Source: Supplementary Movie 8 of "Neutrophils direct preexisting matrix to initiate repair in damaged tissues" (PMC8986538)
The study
The authors tag the extracellular matrix on the surface of internal organs in live mice with a fluorescent dye, injure the organ, and ask where the matrix filling the wound comes from and which cells are involved.

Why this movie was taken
It looks at myeloid cells and tagged matrix together. The mouse is Lyz2Cre;Ai14, so cells of the myeloid lineage express tdTomato (red). Matrix tagged with NHS-FITC is green. The caption gives a liver wound area 24 hours after electroporation, with collagen second harmonic signal in magenta; however, no magenta is visible and a clock is printed, so this may be one of the paper's time-lapses, of liver or of injured peritoneum. The paper's time-lapses were taken of agarose-embedded tissue under a stereomicroscope at 35 °C. One panel; 117 frames; clock 0:00:00 to 0:01:56, about one step per frame if read as h:mm:ss (units not stated). Scale bar probably 50 µm, as stated for the time-lapses.

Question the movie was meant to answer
Do the red myeloid cells and the green tagged matrix move during the recording, and is there any spatial relation between them?

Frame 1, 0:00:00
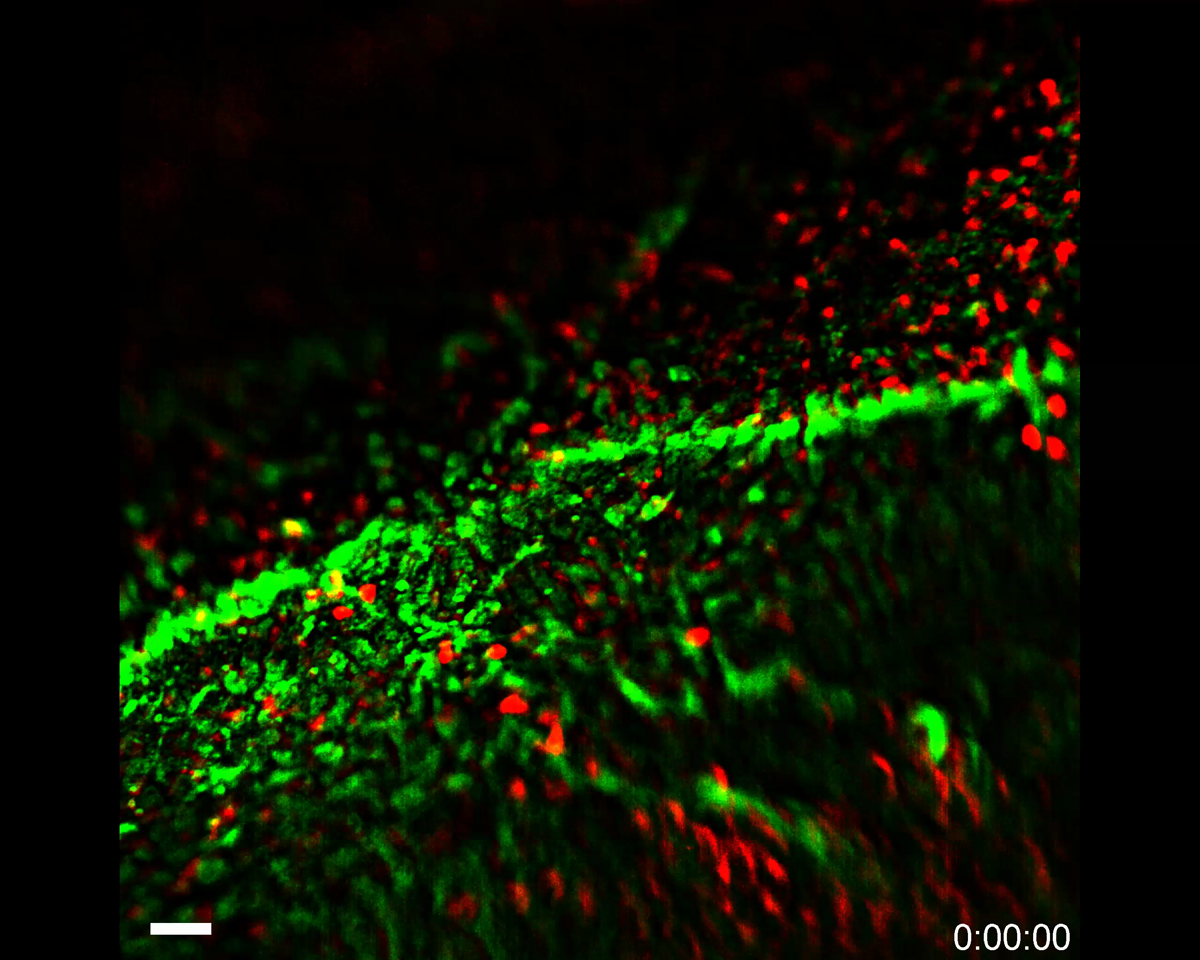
The system is the surface of an injured organ, liver or peritoneum, where a thin protein-rich matrix normally covers and supports the tissue beneath. NHS-FITC bonds covalently to exposed amines, so it marks matrix already present at tagging; any found elsewhere has been moved or broken up, not newly made. The tdTomato cells are of the myeloid lineage, mainly neutrophils, monocytes and macrophages. In wounds generally, these cells crawl in, clear debris and release proteases, and can drag or engulf matrix. The experiment asks whether they and the tagged matrix move, and whether they move together.

The matrix now forms a dense band, probably the original surface layer seen edge-on, which loses its continuity midway, where tagged material spreads into the neighbouring tissue as granules and short strands. This suggests disrupted or displaced matrix, though uneven dye penetration could contribute. Myeloid cells are already abundant: compact, rounded ones crowd beside one end of the band, others sit among the fragments, and elongated ones lie deeper, perhaps aligned with tissue fibres. A few cells coincide with tagged matrix, which could mean attachment, uptake or merely overlap in depth. A single frame cannot show whether anything is moving.

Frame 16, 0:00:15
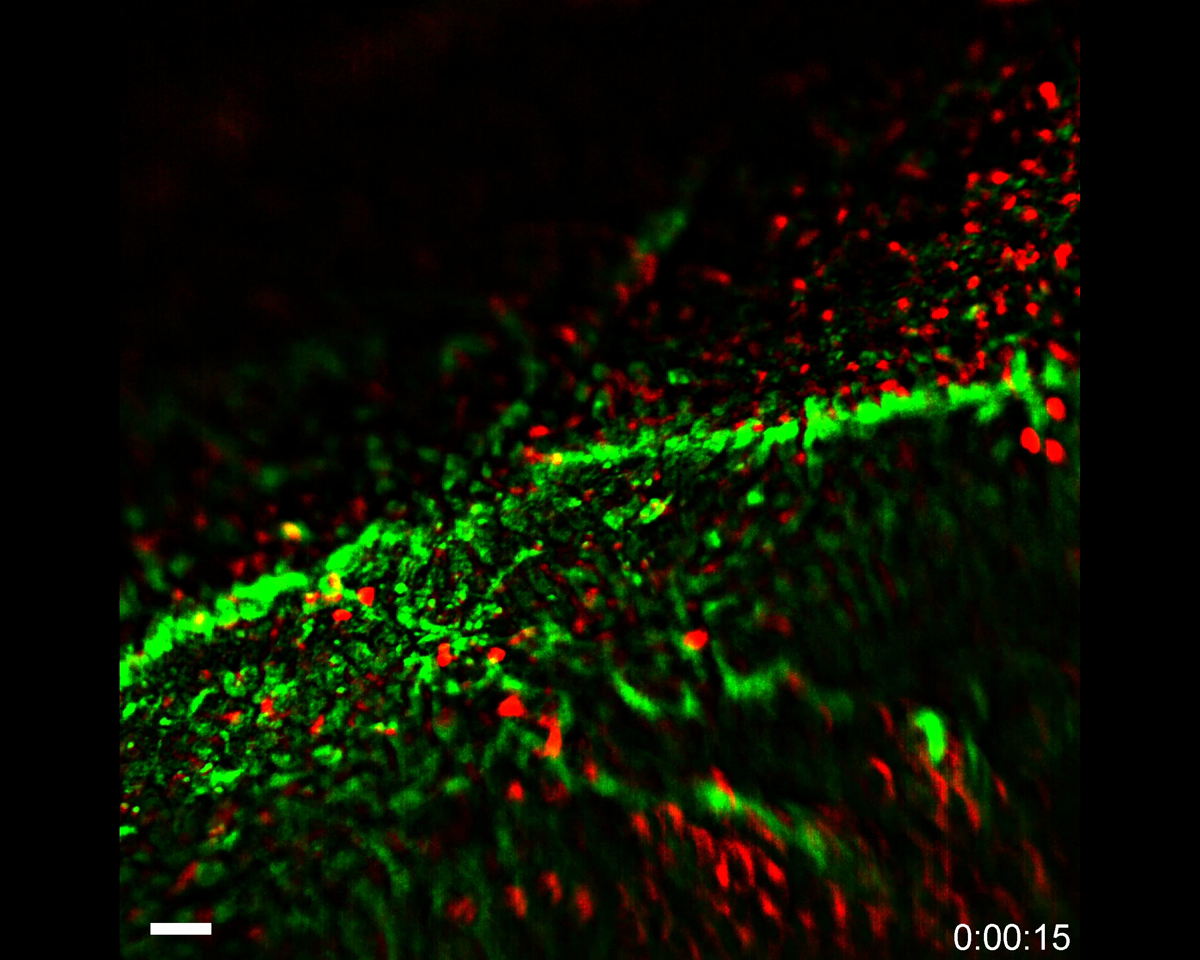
The wound holds two kinds of myeloid cell: large ones that stay anchored and small ones that already crawl. The band, its gap and the larger cells move together by only about 3 µm, probably tissue drift. Against this still background, small tdTomato-positive cells travel, and several bring tagged matrix with them. One in the gap covers about 16 µm with a FITC-rich part beside its tdTomato body and reaches a second cell; a FITC speck with intermittent tdTomato crosses some 27 µm of the fragmented matrix.

Below the gap, a small double-positive cell appears early. A second moves down onto it, and by the end the two abut as a FITC-rich and a tdTomato-rich spot. Attached matrix or ingested fragments would both look like this. The band itself is not displaced, so cells carry small pieces rather than pull the sheet. At one to two µm per clock step these cells would be implausibly fast if steps were seconds, since neutrophils in inflamed connective tissue move near 8 µm/min (PMC2645696); each step probably lasts longer.

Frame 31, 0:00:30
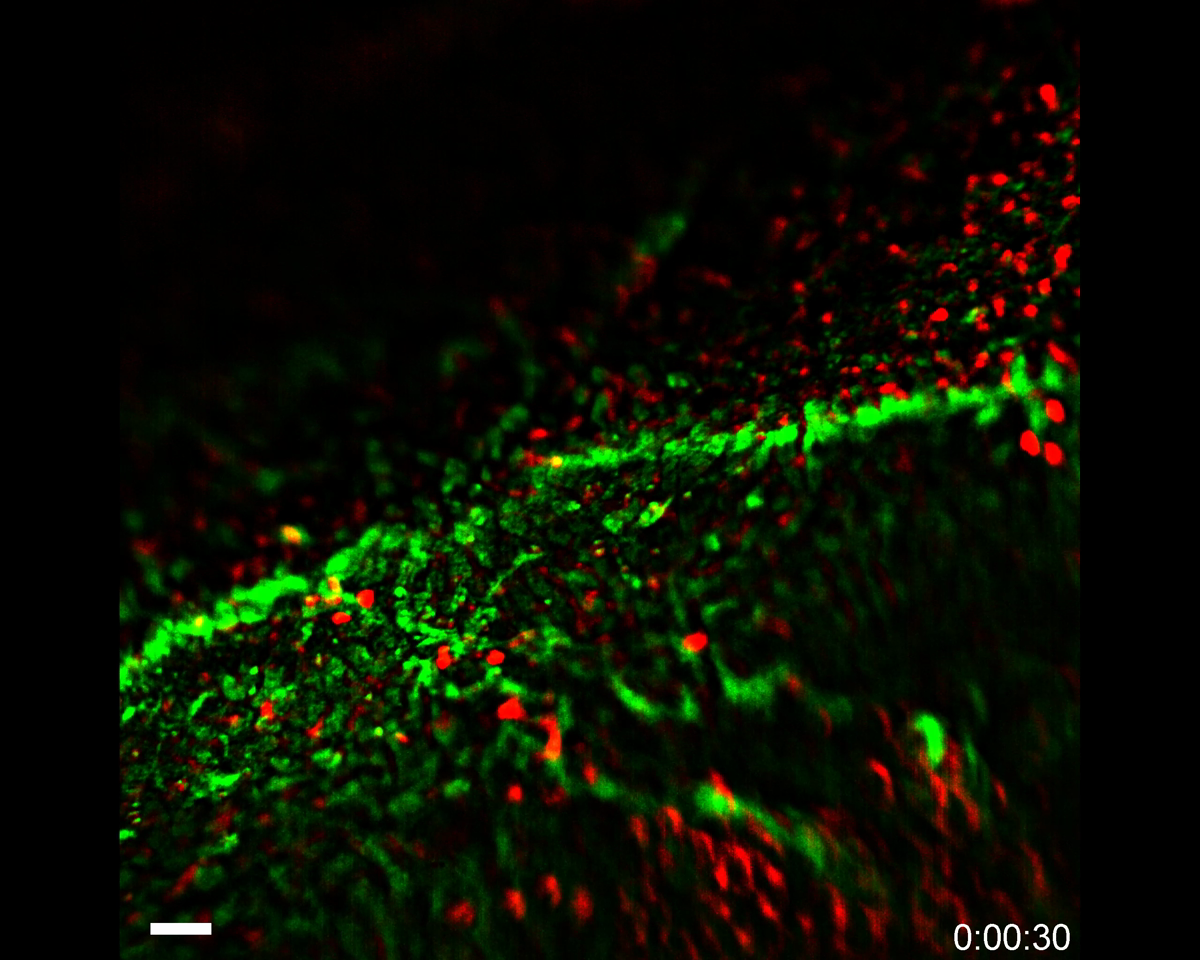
Small myeloid cells keep crawling through the fragments with tagged matrix attached or inside, while the band, its gap and the large myeloid cells shift together by only about 2 µm. The clearest case lies in the fragments below the gap, where tdTomato and FITC advance as one object for about 25 µm. Another double-positive cell deeper in the gap moves about 16 µm with both signals in step, and a FITC speck further out covers about 33 µm. Two signals keeping together over several cell widths is hard to explain by chance overlap or changing focus.

The FITC-rich and tdTomato-rich pair separates from about 10 to 18 µm. Both partners show some FITC, so these are probably two matrix-bearing cells parting rather than one cell dropping its cargo.

On the crowded band segment, a tdTomato cell with a FITC cap settles in a narrow break and waits there. It could be probing an opening, or simply be adhering to the band's edge.

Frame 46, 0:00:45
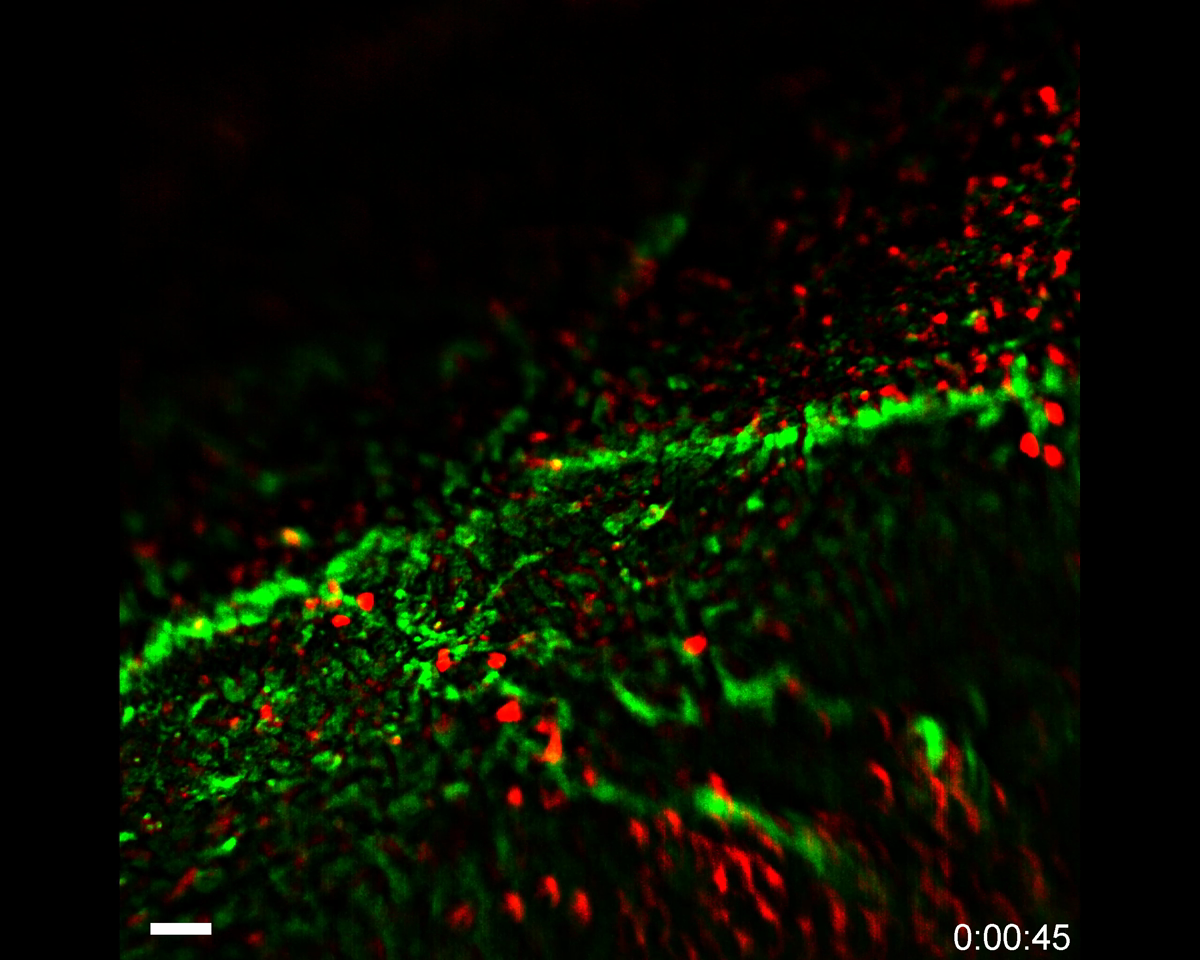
A myeloid cell now crosses the matrix band. The tdTomato cell that waited in the narrow break flattens, slips through over about five steps and emerges on the inner side, where a FITC-positive piece is seen just behind it. In other tissue, immune cells squeeze through existing holes in collagen layers (PMC6581915), and this looks similar, although passage above or below the band is not excluded. A second cell leaves the crowd on the outer side, gains a visible FITC cap and nears the band.

Among the fragments, small double-positive cells continue: one advances about 26 µm, another FITC speck about 24 µm, and a third about 29 µm with tdTomato following part of the way. The pair below the gap comes slightly closer before its FITC-rich member fades, leaving a single mixed spot; uptake is not shown.

The band and the large myeloid cells shift only about 2 µm together, so the movement belongs to a small, motile set of cells and the pieces they bear.

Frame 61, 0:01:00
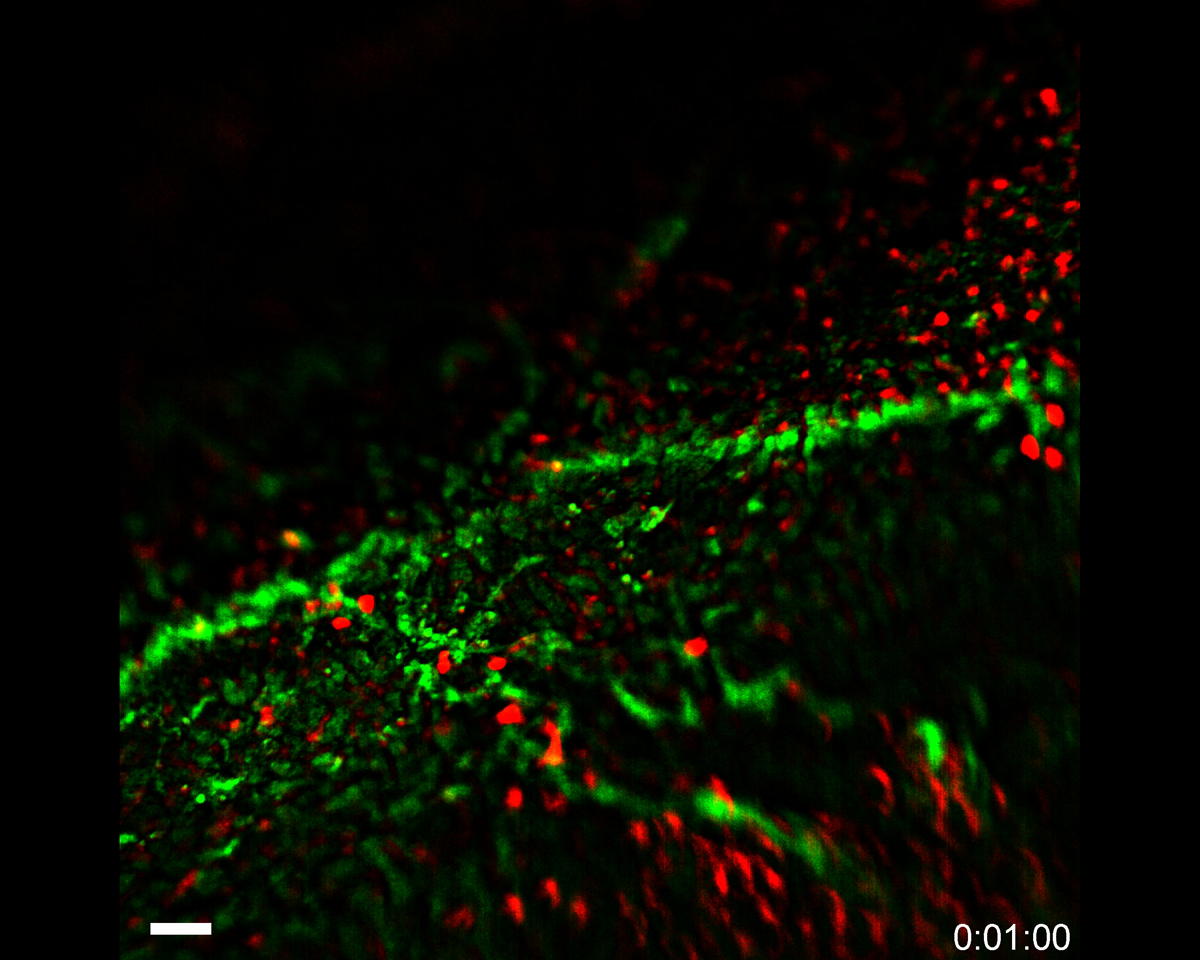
Two more myeloid cells cross the band from its crowded outer side. One, bearing a FITC cap, reaches a notch in the band, narrows and passes through in about six steps; it travels some 40 µm in the interval and emerges with little FITC. It may have left matrix at the band, or its cargo may have turned out of focus. The other crosses near the break used earlier and is still double-positive on the inner side. The band keeps its shape, so the cells pass through or around it without carrying it along.

Inside the tissue, a FITC-rich speck moves about 37 µm along the inner edge of the gap until it overlies a tdTomato cell, then dims there. This could be handover or uptake, but crossing in depth would look alike. The mixed spot below the gap is not lost for good: several small double-positive cells now occupy that place.

The band and the large rounded cells on the fragments again shift only about 2 µm together, and the mixed spot at the broken band end stays put.

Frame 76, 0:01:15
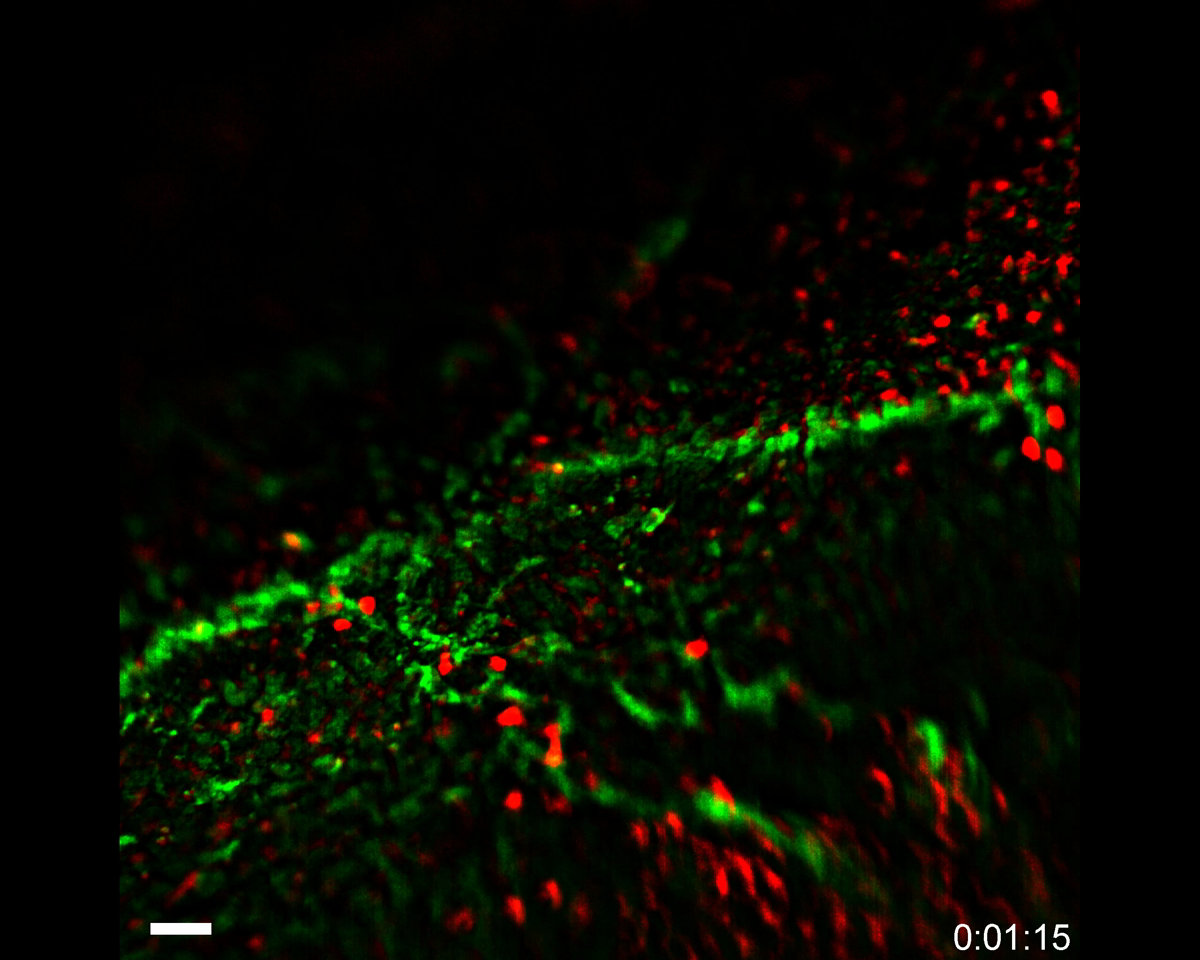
Small matrix-bearing cells keep moving through the wound while the large cells stay anchored. In the gap, a tdTomato body and a FITC-rich part travel together for about 20 µm, changing their relative position as they go, which fits a crawling cell with matrix on or in it. Further out among the fragments, a FITC speck that shows tdTomato only at times moves about 18 µm. That flicker suggests the tdTomato body passes in and out of the focal plane, so a FITC-only speck need not be free matrix.

The myeloid cell that had crossed the band at the notch moves on into the tissue by about 25 µm, still with little FITC, away from the crowd it left.

The band, its broken ends and the rounded cells among the fragments shift together by only 1-2 µm. The elongated myeloid cell on a deeper matrix strand and the spot at the broken band end keep their mixed signal without moving, so matrix contact occurs in stationary cells too.

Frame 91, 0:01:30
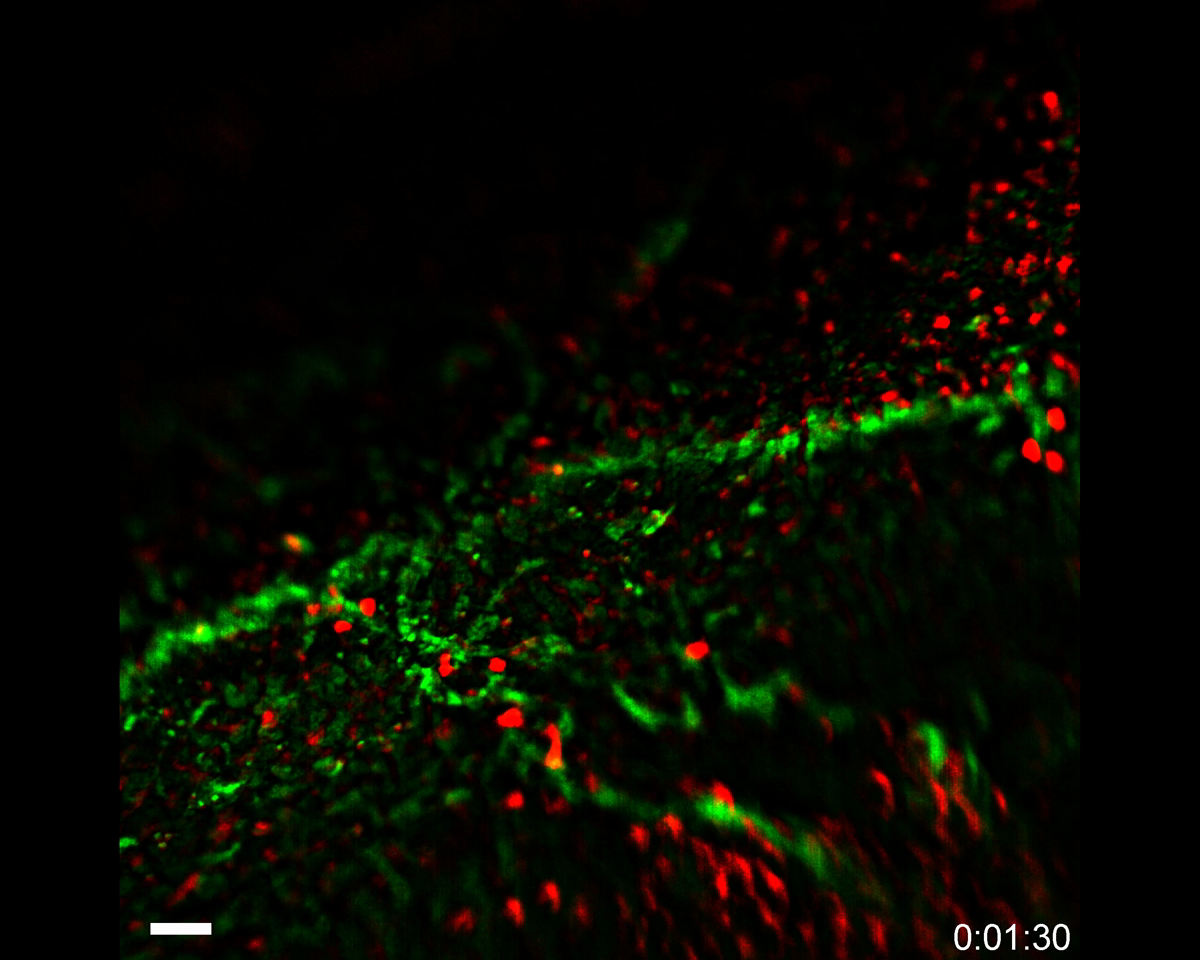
Transport of small matrix pieces continues among the fragments. Several FITC specks travel about 20-26 µm through the fragmented matrix below the band, in different directions. One was already moving earlier and showed tdTomato at times, so it is probably carried by a myeloid cell; for others the carrier is not clear, and an unlabelled cell or a cell body out of focus remains possible.

Late in the interval, another FITC speck moves inward beside the broken band end and reaches a tdTomato cell there, the first sign of cargo-like movement at the edge of the gap itself. It reaches that cell only at the end, so contact rather than uptake is shown.

The cell that crossed the band slows, covering about 17 µm. The band, both broken ends and the large rounded cells shift together by less than 2 µm, so the gap is neither drawn closed nor visibly filled. The mixed signals at the band end and in the elongated deeper cell persist, consistent with stable contact or retained matrix.

